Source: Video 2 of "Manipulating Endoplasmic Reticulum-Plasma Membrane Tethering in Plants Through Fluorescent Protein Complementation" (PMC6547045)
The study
The authors use bimolecular fluorescence complementation (BiFC) to examine where pairs of membrane-associated proteins locate in plant cells. Each protein carries one non-fluorescent half of Venus; fluorescence appears when the two halves reassemble, which can also happen spontaneously.

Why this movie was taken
It is a live recording of one BiFC pair, FLS2 (a receptor-like kinase, an integral membrane protein) and StRem1.3 (a potato remorin, a peripheral membrane protein), transiently expressed from the 35S promoter in Nicotiana benthamiana leaf cortical cells by Agrobacterium infiltration. Leaves were generally imaged 3 days after infiltration. Green is reassembled Venus in the FLS2-StRem1.3 complex; no other marker is shown. Single confocal panel, 100 consecutive frames without added intervals. Timing is uncertain: the methods give about 0.78 frames per second, but a figure legend describes an 80 s series. No clock is printed. Scale bar 10 µm. A companion movie shows an endoplasmic reticulum marker expressed alone.

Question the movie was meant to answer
How is the FLS2-StRem1.3 BiFC signal distributed in the cells, and how does it behave over time?

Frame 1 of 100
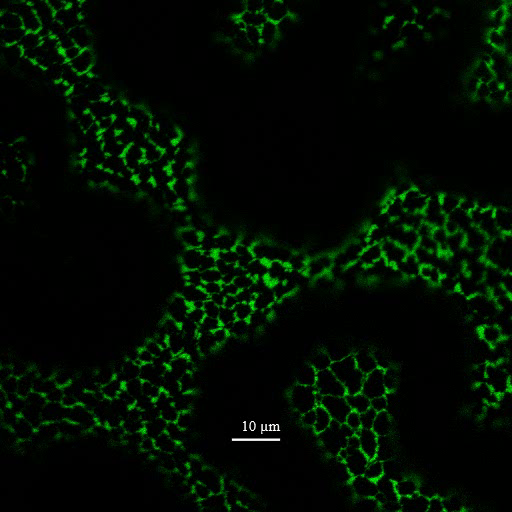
These are leaf cells, probably lobed epidermal pavement cells, whose thin cortical cytoplasm is squeezed between the plasma membrane and a large vacuole. FLS2, the flagellin receptor, is inserted into the endoplasmic reticulum (ER) as it is made, and normally travels through the Golgi to the plasma membrane. StRem1.3 is made in the cytosol and attaches to the inner face of the plasma membrane. Venus reassembles where their tagged halves meet on the cytosolic side, and is known to be practically irreversible, so the signal can include chance encounters and can hold the pair together.

In this frame, the complex lies in a polygonal network of thin strands with many three-way junctions, enclosing meshes up to several micrometres wide, rather than in the even sheet expected of plasma membrane seen face-on. This is the architecture of cortical ER: open tubules in one lobe, thicker strands and small patches resembling cisternae elsewhere. The large dark areas are probably where the focal plane misses the cortex.

The complex may therefore be held in the ER, perhaps with remorin tethered to FLS2 before export, though shape alone cannot exclude ER–plasma membrane contacts or some dimmer surface signal. The series will test whether the network remodels as ER does; one frame cannot show movement.

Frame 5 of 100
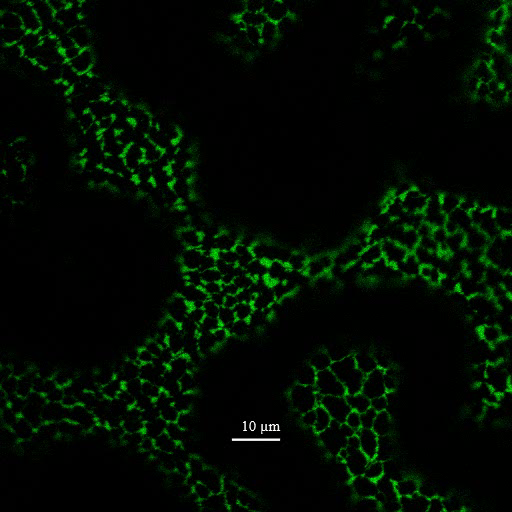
The network holds almost entirely still over these four frame intervals, about 3 to 5 s depending on which timing is right. The same tubules enclose the same meshes in the open lobe, and the thicker strands and small patches of neighbouring lobes keep their places. I see no tubule clearly growing, sliding, fusing or retracting, and no mesh closing.

In other plant cells, myosin motors on actin drive cortical ER remodelling and streaming, often visibly within seconds, although some junctions and patches persist at anchor points. This quiet network therefore hints at strong anchoring. One possibility is that FLS2 in the ER and StRem1.3 on the plasma membrane are bridged across the narrow gap by reassembled Venus, which would pin ER to the cell surface. That would favour contacts between the two membranes over a complex free within the ER, but a few seconds cannot rule out naturally slow ER or weak actomyosin activity.

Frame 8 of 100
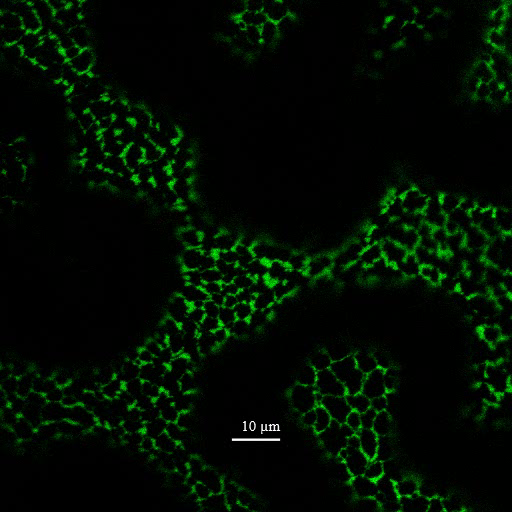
The network is still static: over another three frame intervals, roughly 2 to 4 s, the same tubules, junctions and cisterna-like patches persist, and differences along the strands are no larger than frame-to-frame flicker. That makes about 6 to 9 s without a clear rearrangement.

Not only the junctions hold. In the open lobe, thin tubules spanning several micrometres between junctions also keep their course. ER pinned only at scattered points would leave such spans free to sway or slide under myosin pull, so the complex may be attaching tubules along much of their length, as expected if reassembled Venus bridges ER and plasma membrane. Weak actomyosin activity in these cells would look the same, and the ER marker expressed alone is the comparison that could separate the two.

I also see no mobile, Golgi-like spots, so this interval gives no sign of the complex leaving the network in carriers. A still network does not mean still proteins, since molecules could diffuse along evenly labelled tubules unseen.

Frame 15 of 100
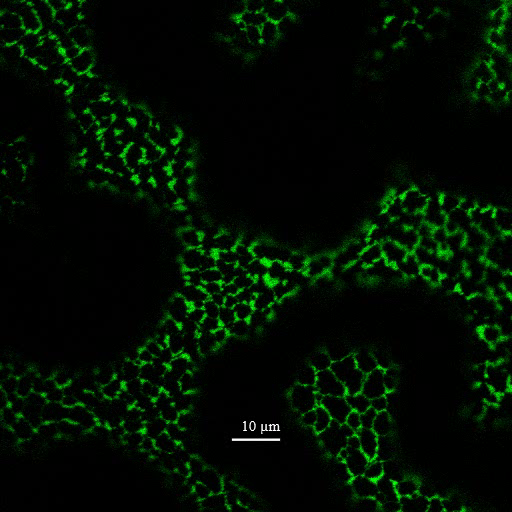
The ER-shaped network carrying the FLS2–StRem1.3 complex stays locked in place for another seven frame intervals, making about 11 to 18 s in all without a clear rearrangement. The open lobe keeps the same meshes, and in the neighbouring lobes the compact patches neither spread into sheets nor resolve into tubules.

The smallest closed loops also persist, which adds something. In ER studied elsewhere, membrane tension can make junctions slide together and small rings close, even without motor pull. Loops that stay open suggest that something resists that tension, probably attachment to the cell surface, so weak myosin activity alone is a slightly less complete explanation. Ring closure can be slow, however, so this remains tentative.

The stillness is shared by all the lobes in focus, whether their network is open or dense. That fits a general effect of the complex, but also a general lack of streaming in this tissue.

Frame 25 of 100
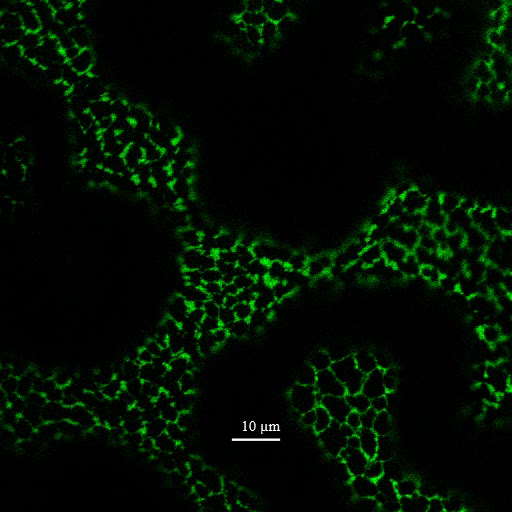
The FLS2–StRem1.3 complex still holds its ER-shaped pattern: over ten more frame intervals, roughly 8 to 13 s, I see no tubule growing, sliding or retracting and no loop closing. The total is now about 19 to 31 s. In other plant cells, actively streaming cortical ER would usually have rearranged noticeably by then, so a brief pause has become a less likely explanation than sustained anchoring or generally weak actomyosin activity.

The label also limits this reading. It reports the complex, not all ER membrane. In the denser lobes, separate patches and short strands keep their shapes and the gaps between them stay dark. If Venus reassembles mainly where ER touches the plasma membrane, those patches could be fixed contact zones, while unlabelled ER moves unseen between or beneath them. The near-continuous mesh of the open lobe makes that less likely there, since nearly the whole visible network is both labelled and still.

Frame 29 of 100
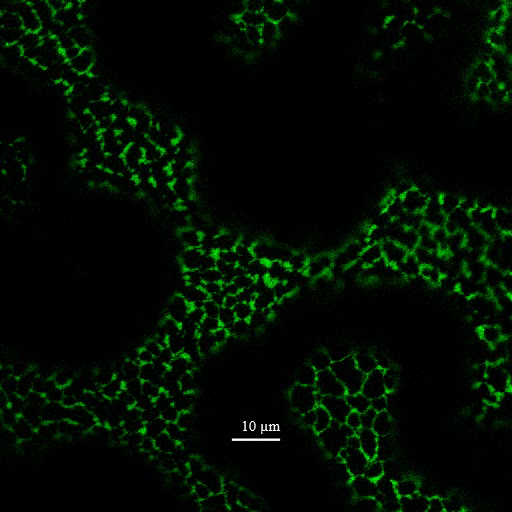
The network carrying the FLS2–StRem1.3 complex did not visibly rearrange over these four frame intervals (about 3 to 5 s), bringing the still period to roughly 22 to 36 s. The long, thin tubules across the open lobe keep their course from frame to frame, with no brief sway and return. In the neighbouring lobe, the isolated ring and the short strands beside it also stay in place.

The lack of even small excursions suggests that the labelled membrane is held firmly, rather than being pulled about and springing back. This fits attachment of ER to the plasma membrane along the tubules, possibly by reassembled Venus, but low myosin-driven activity throughout the tissue would still explain much of it. These frames add duration to the evidence without separating those causes, and they still show no mobile carriers taking the complex out of the network.

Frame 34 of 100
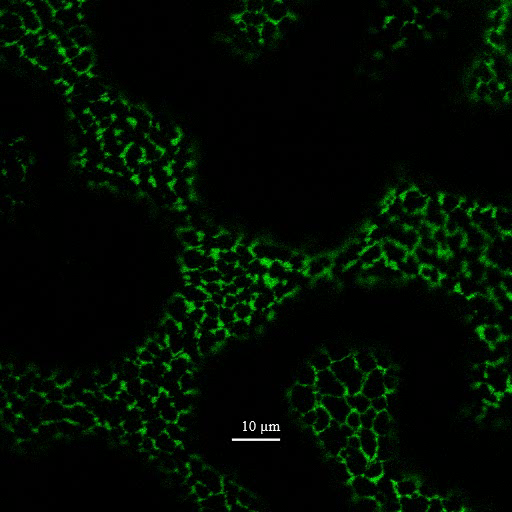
The FLS2–StRem1.3 complex remains in the same fixed, ER-shaped network over five more frame intervals (about 4 to 6 s), so the still period is now roughly 26 to 42 s. The labelled strands hold their position even in the narrow neck joining two of the denser regions, and the bright cisterna-like patch beside it neither spreads nor breaks into tubules. The open lobe keeps the same meshes, and the signal falls by about 6%, part of a steady loss that fits bleaching of Venus rather than movement of the complex.

In other plant cells, persistent ER patches often sit among tubules that continue to move. Here both stay put, which fits attachment spread along much of the labelled membrane, probably through FLS2 in the ER joined to remorin on the plasma membrane, better than a few isolated anchors. Generally weak actomyosin activity still cannot be excluded from this movie alone, and streaming of unlabelled material deeper in the cytoplasm would go unseen.

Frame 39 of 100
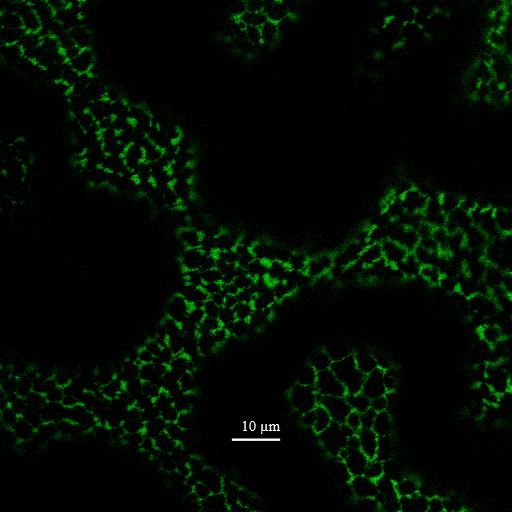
The ER-shaped network carrying the FLS2–StRem1.3 complex stays fixed for five more frame intervals (about 4 to 6 s), so the still period is now roughly 30 to 49 s. The curved tubules in the dense lobe beyond the neck, the ring with its thick, bright side, and the wide meshes of the open lobe all persist, and slight softening of some strands is no more than flicker or a small focus change.

The meshes also stay dark. Plasma membrane should stretch across them, so the complex shows no detectable spread away from the strands. That fits a complex confined by its FLS2 half to the ER, whether wholly within the ER or bridged to remorin on the plasma membrane. It argues against a large pool moving freely in the plasma membrane, though a dim one could be missed. Confinement does not itself explain why the ER is still, so anchoring and weak actomyosin activity both remain possible.

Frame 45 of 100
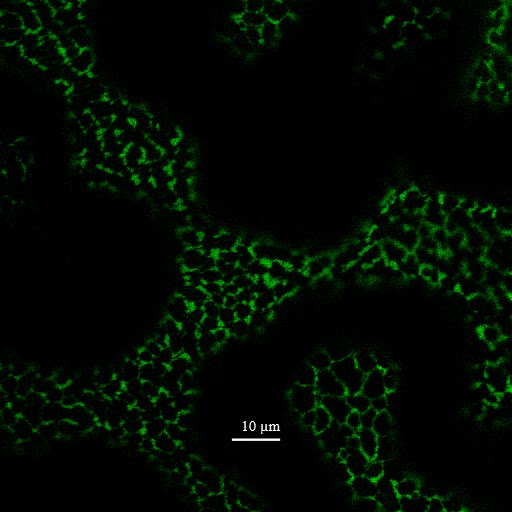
The FLS2–StRem1.3 complex keeps its fixed, ER-shaped pattern for six more frame intervals (about 5 to 8 s), making roughly 35 to 56 s without a clear rearrangement. The open lobe holds the same meshes, and the dense lobe beyond the neck keeps its short strands and thick-sided ring.

Those short strands are informative because several seem to end blindly near the lobe's margin. In other plant cells, free tubule tips readily extend or retract, yet none of these visibly grows, shrinks or joins a neighbour. If they are true tips, they too may be held, perhaps where FLS2 in the ER is bridged to remorin on the plasma membrane. They could instead be stretches of longer tubules that continue out of focus, or labelled contact zones on ER that is otherwise unlabelled. Low actomyosin activity could also keep tips quiet, so the cause of the stillness remains unresolved.

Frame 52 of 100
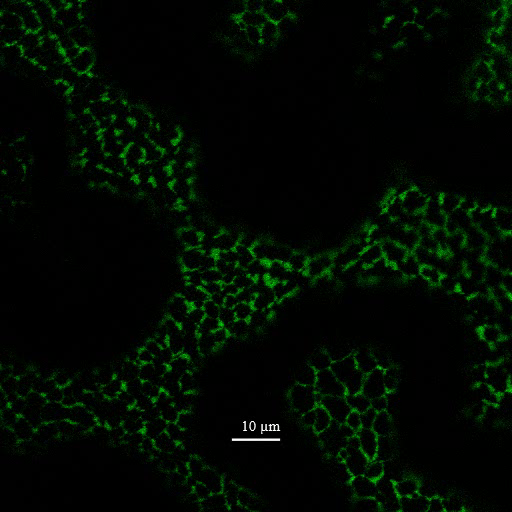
The FLS2–StRem1.3 complex stays in the same ER-shaped network for seven more frame intervals (about 5 to 9 s), so the total is now roughly 41 to 65 s with no visible rearrangement. The signal fades steadily by about 8%, as bleaching of Venus would produce, so it does not mean that complex is leaving the network.

The two kinds of network do not say equally much about anchoring. In the open lobe, fairly straight tubules meet mainly at three-way junctions, a layout in which membrane tension can nearly balance; this qualifies my earlier use of its persistent loops, since such a mesh could stay put with few attachments if myosin pulled little. In the dense lobes, short bent strands and irregular patches also keep their shapes, although tension should tend to straighten or round free membrane. Those shapes are probably held locally, which fits ER bridged to plasma membrane by the complex, though cytoskeletal or native contact-site anchors could do the same.

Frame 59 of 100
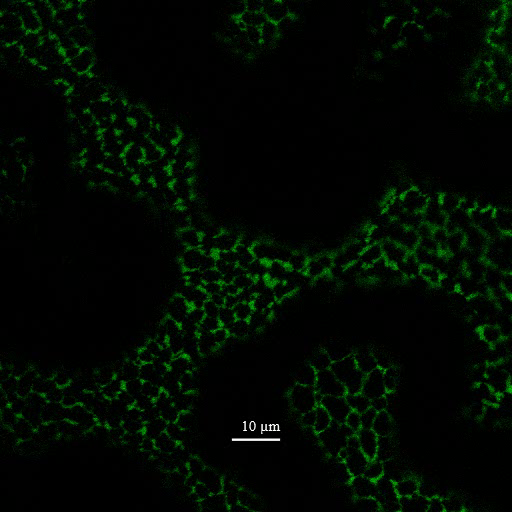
The FLS2–StRem1.3 complex stays almost entirely fixed in its ER-shaped network for seven more frame intervals (about 5 to 9 s), bringing the total to roughly 46 to 74 s. The open lobe keeps its meshes, and the thick-sided ring and bent strands of the dense lobes stay in place. In the dim lobe on the far side of the neck, the long strands bordering an elongated mesh look slightly different, but the signal there is too weak to tell a small rearrangement from a focus change.

Stability approaching a minute fits long-lived attachments. Natural tethers can bind and release, whereas reassembled Venus is practically irreversible, so any bridge it forms between ER and plasma membrane should persist and more could accumulate during the days of expression. Such a bridge could therefore create or exaggerate the anchoring, rather than report a normal FLS2–remorin contact. Low actomyosin activity remains the main alternative.

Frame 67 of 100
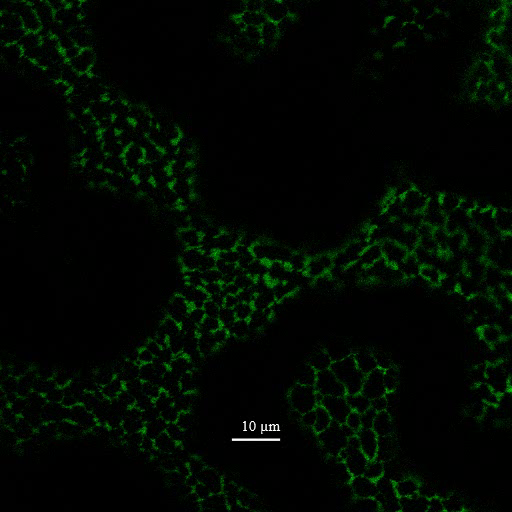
The FLS2–StRem1.3 complex stays in its fixed, ER-shaped network for eight more frame intervals (about 6 to 10 s), bringing the total to roughly 53 to 85 s. The small loops and wide meshes of the open lobe persist, as do the bright patches beside the neck. The possible strand shift I noted in a dim lobe does not develop into a clear rearrangement, so it was probably a focus or signal change.

The brightness pattern also persists: the patches stay brighter than the neighbouring tubules, with no visible flow of complex between them. This could mean that the complex is trapped, perhaps where ER and plasma membrane are bridged. However, complexes exchanging evenly through the ER would give the same steady pattern. Photobleaching one region and watching for recovery would separate the two; this movie shows only that the membrane pattern is still, and low actomyosin activity could still explain that.

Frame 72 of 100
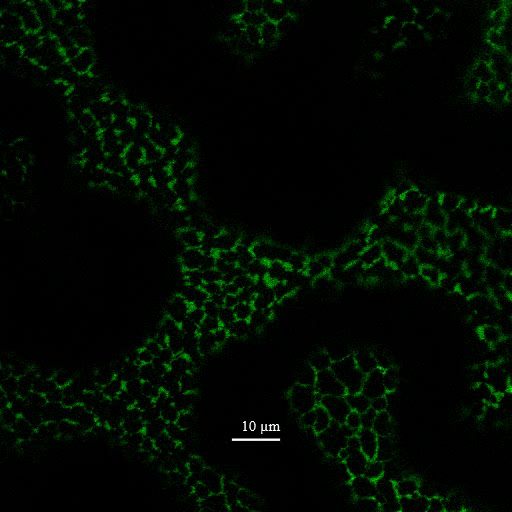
The FLS2–StRem1.3 complex stays in the same fixed, ER-shaped network for five more frame intervals (about 4 to 6 s), bringing the total to roughly 57 to 91 s without a clear rearrangement. The bright patches beside the neck, the closed loops of the dense lobe and the wide meshes of the open lobe all persist. The signal, which had been fading, turns up by about 14% across all lobes while the noise rises with it, so the detector gain was probably raised; this makes faint loops easier to see and is not new complex forming.

The timing of the stillness bears on one further alternative. Repeated laser scanning bleaches Venus here and can damage plant cells and stop actomyosin-driven movement, but the network was already quiet in the first few frames and did not slow down progressively. Light damage building up during the movie is therefore an unlikely cause, although exposure or stress before recording remains possible. Lasting ER attachment, perhaps through reassembled Venus, and low motor activity from the outset both still fit.

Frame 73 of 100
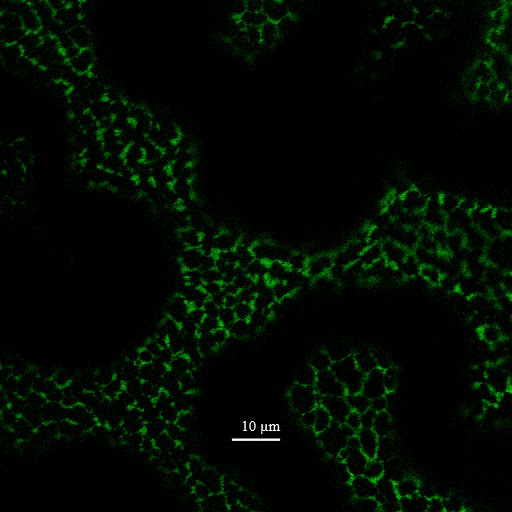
The FLS2–StRem1.3 complex stays in the same fixed, ER-shaped network over this single frame interval (about 0.8 to 1.3 s), so the still period is now roughly 58 to 92 s. The loops of the dense lobe, the strands through the neck and the wide meshes of the open lobe all keep their positions. All lobes brighten again, by about 8% in one frame and with more noise, which points to the same gain rise; new Venus would have to mature throughout the tissue within a second.

Consecutive frames also test for fast motion. In other N. benthamiana cells, myosin-driven flow carries organelles at about 0.6 to 1.5 µm per second (PMC4591342), yet no labelled strand here shifts by anything like that. Rapid back-and-forth movement hidden between the more widely spaced comparisons is therefore less likely. This supports real stillness of the labelled membrane, without separating attachment to the plasma membrane from low actomyosin activity.

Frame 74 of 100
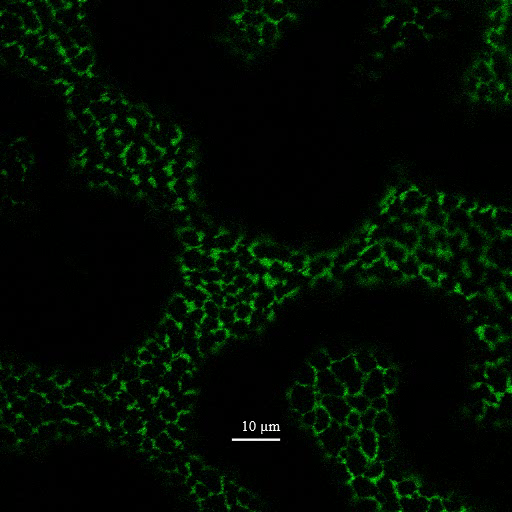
The FLS2–StRem1.3 complex stays in the same fixed, ER-shaped network over this single frame interval (about 0.8 to 1.3 s), so the still period is now roughly 58 to 94 s. The bright patch beside the neck, the small loops of the dense lobe and the thin tubules of the open lobe all keep their positions. Every lobe brightens by roughly another 7% as the apparent gain rise continues, which changes how clearly thin strands show beside the neck, but their ends and junctions do not shift, so tubules are not growing or fusing.

The interval adds no new mechanism. It remains consistent with ER held against the plasma membrane, possibly by reassembled Venus joining FLS2 in the ER to remorin at the cell surface, and also with low actomyosin activity in these cells.

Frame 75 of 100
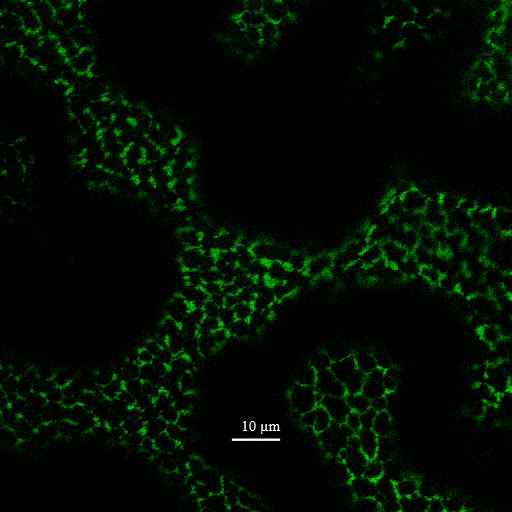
The FLS2–StRem1.3 complex stays in the same fixed, ER-shaped network over this single frame interval (about 0.8 to 1.3 s), so the still period is now roughly 59 to 95 s. The polygonal meshes of the open lobe, the bright patches beside the neck and the oblique strand at the dense lobe's margin all keep their positions. A very small loop low in the open lobe looks more completely outlined, but the same closed ring was already there in the first frame and throughout; a further 8% brightening in all lobes, probably from detector gain, simply shows its thin tubules better, so no ring is closing.

The interval adds no new mechanism: ER held against the plasma membrane, possibly by reassembled Venus joining FLS2 to remorin, and low actomyosin activity both still fit.

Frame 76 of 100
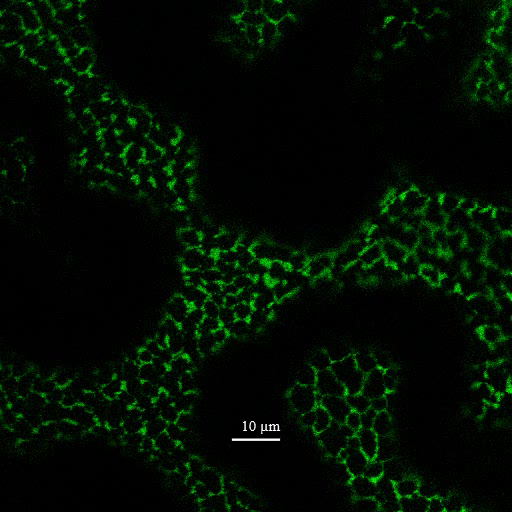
The FLS2–StRem1.3 complex stays in the same fixed, ER-shaped network over this single frame interval (about 0.8 to 1.3 s), so the still period is now roughly 60 to 96 s. The bright patches beside the neck, the oblique strand at the dense lobe's margin and the junctions of the open lobe all hold their positions. The very small loop low in the open lobe keeps its outline, as a persistent ring of tubule should. All lobes brighten by about 8% once more, making roughly half again since frame 67; a rise so even, with the noise growing alongside, fits detector gain and gives no evidence that more complex has formed.

The interval adds no new mechanism: ER held against the plasma membrane, possibly by reassembled Venus bridging FLS2 to remorin, and low actomyosin activity both still fit.

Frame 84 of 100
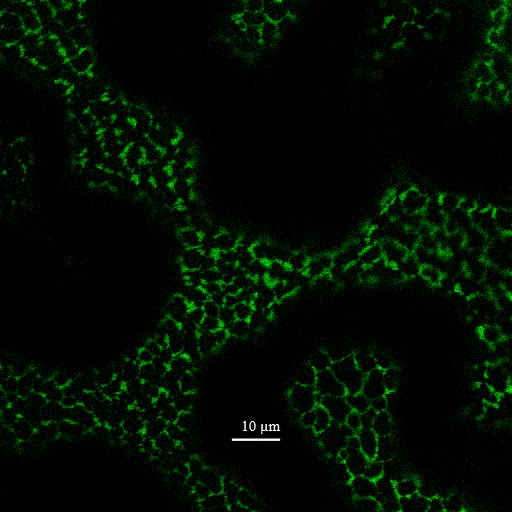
The FLS2–StRem1.3 complex keeps its fixed, ER-shaped network over eight more frame intervals (about 6 to 10 s), so the still period is now roughly 66 to 106 s. The bright patches beside the neck, the small loops of the dense lobe and the junctions of the open lobe all persist.

In the dim lobe farthest from the neck, some strands that looked separate now join into more complete meshes, while the open lobe is slightly fainter. With no strand visibly extending or sliding, a small change in focal depth is more likely than tubules fusing. This favours my earlier alternative that some apparent blind ends are parts of longer tubules lying partly out of focus, so they are weaker evidence for held tips.

Long-lived ER–plasma membrane attachment, possibly through reassembled Venus, still fits, as does low actomyosin activity.

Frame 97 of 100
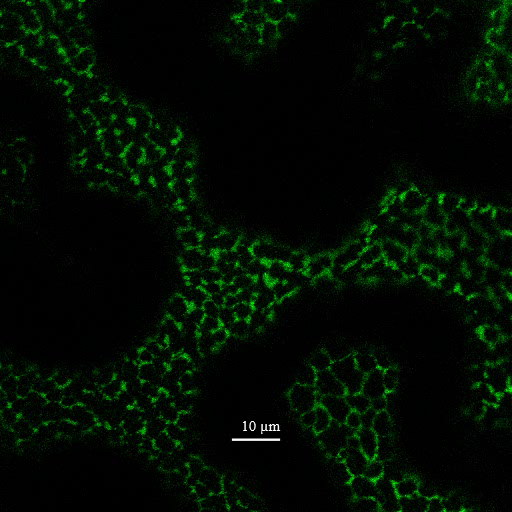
The ER-shaped network carrying the FLS2–StRem1.3 complex stays in place through the longest interval compared so far, 13 frame intervals (about 10 to 17 s), making roughly 77 to 123 s without a clear rearrangement. Slow creep, too small to see between neighbouring frames, should add up over such a gap. Yet the three-way junctions of the open lobe, the thick-sided ring and the oblique strands at the neck all keep their positions, so the labelled membrane is neither streaming nor noticeably drifting.

Slight, uneven dimming comes without any movement of signal into the dark meshes or into mobile spots, so it is more likely bleaching or a focus change than complex leaving the ER. Firm ER–plasma membrane attachment, possibly made or strengthened by reassembled Venus, remains a good explanation. If the ER marker expressed alone moves freely in comparable cells, that would weaken the low-actomyosin alternative, though it would not by itself show that Venus is the tether.

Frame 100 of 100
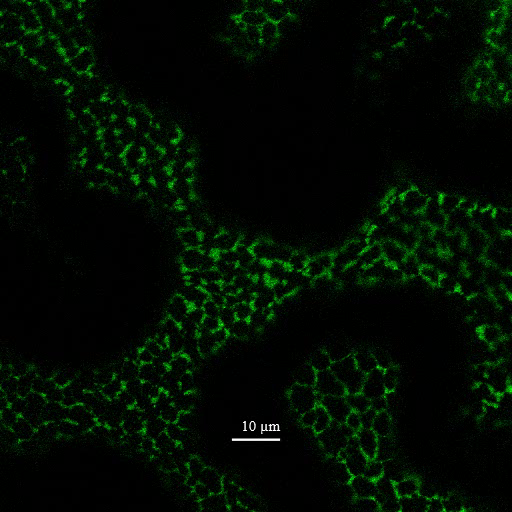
The FLS2–StRem1.3 complex ends the series in the same fixed, ER-shaped network, with no clear rearrangement over these last three frame intervals (about 2 to 4 s) or the whole recording of roughly 80 to 127 s. The open lobe keeps its junctions and meshes, and the bright patch by the neck stays in place. A small neighbouring lobe looks crisper, but its strands do not move, so a focus change is likely.

Bridging across two membranes would explain both location and stillness. If FLS2 still in the ER is caught by remorin already on the plasma membrane, irreversible Venus reassembly could block FLS2's export while pinning the tubules to the cell surface. That remains an inference: the movie shows a stable network, not the second membrane or the tether. Comparing ER movement with and without the BiFC pair in matched cells would test whether the pair causes the stillness or these cells simply have low actomyosin activity.

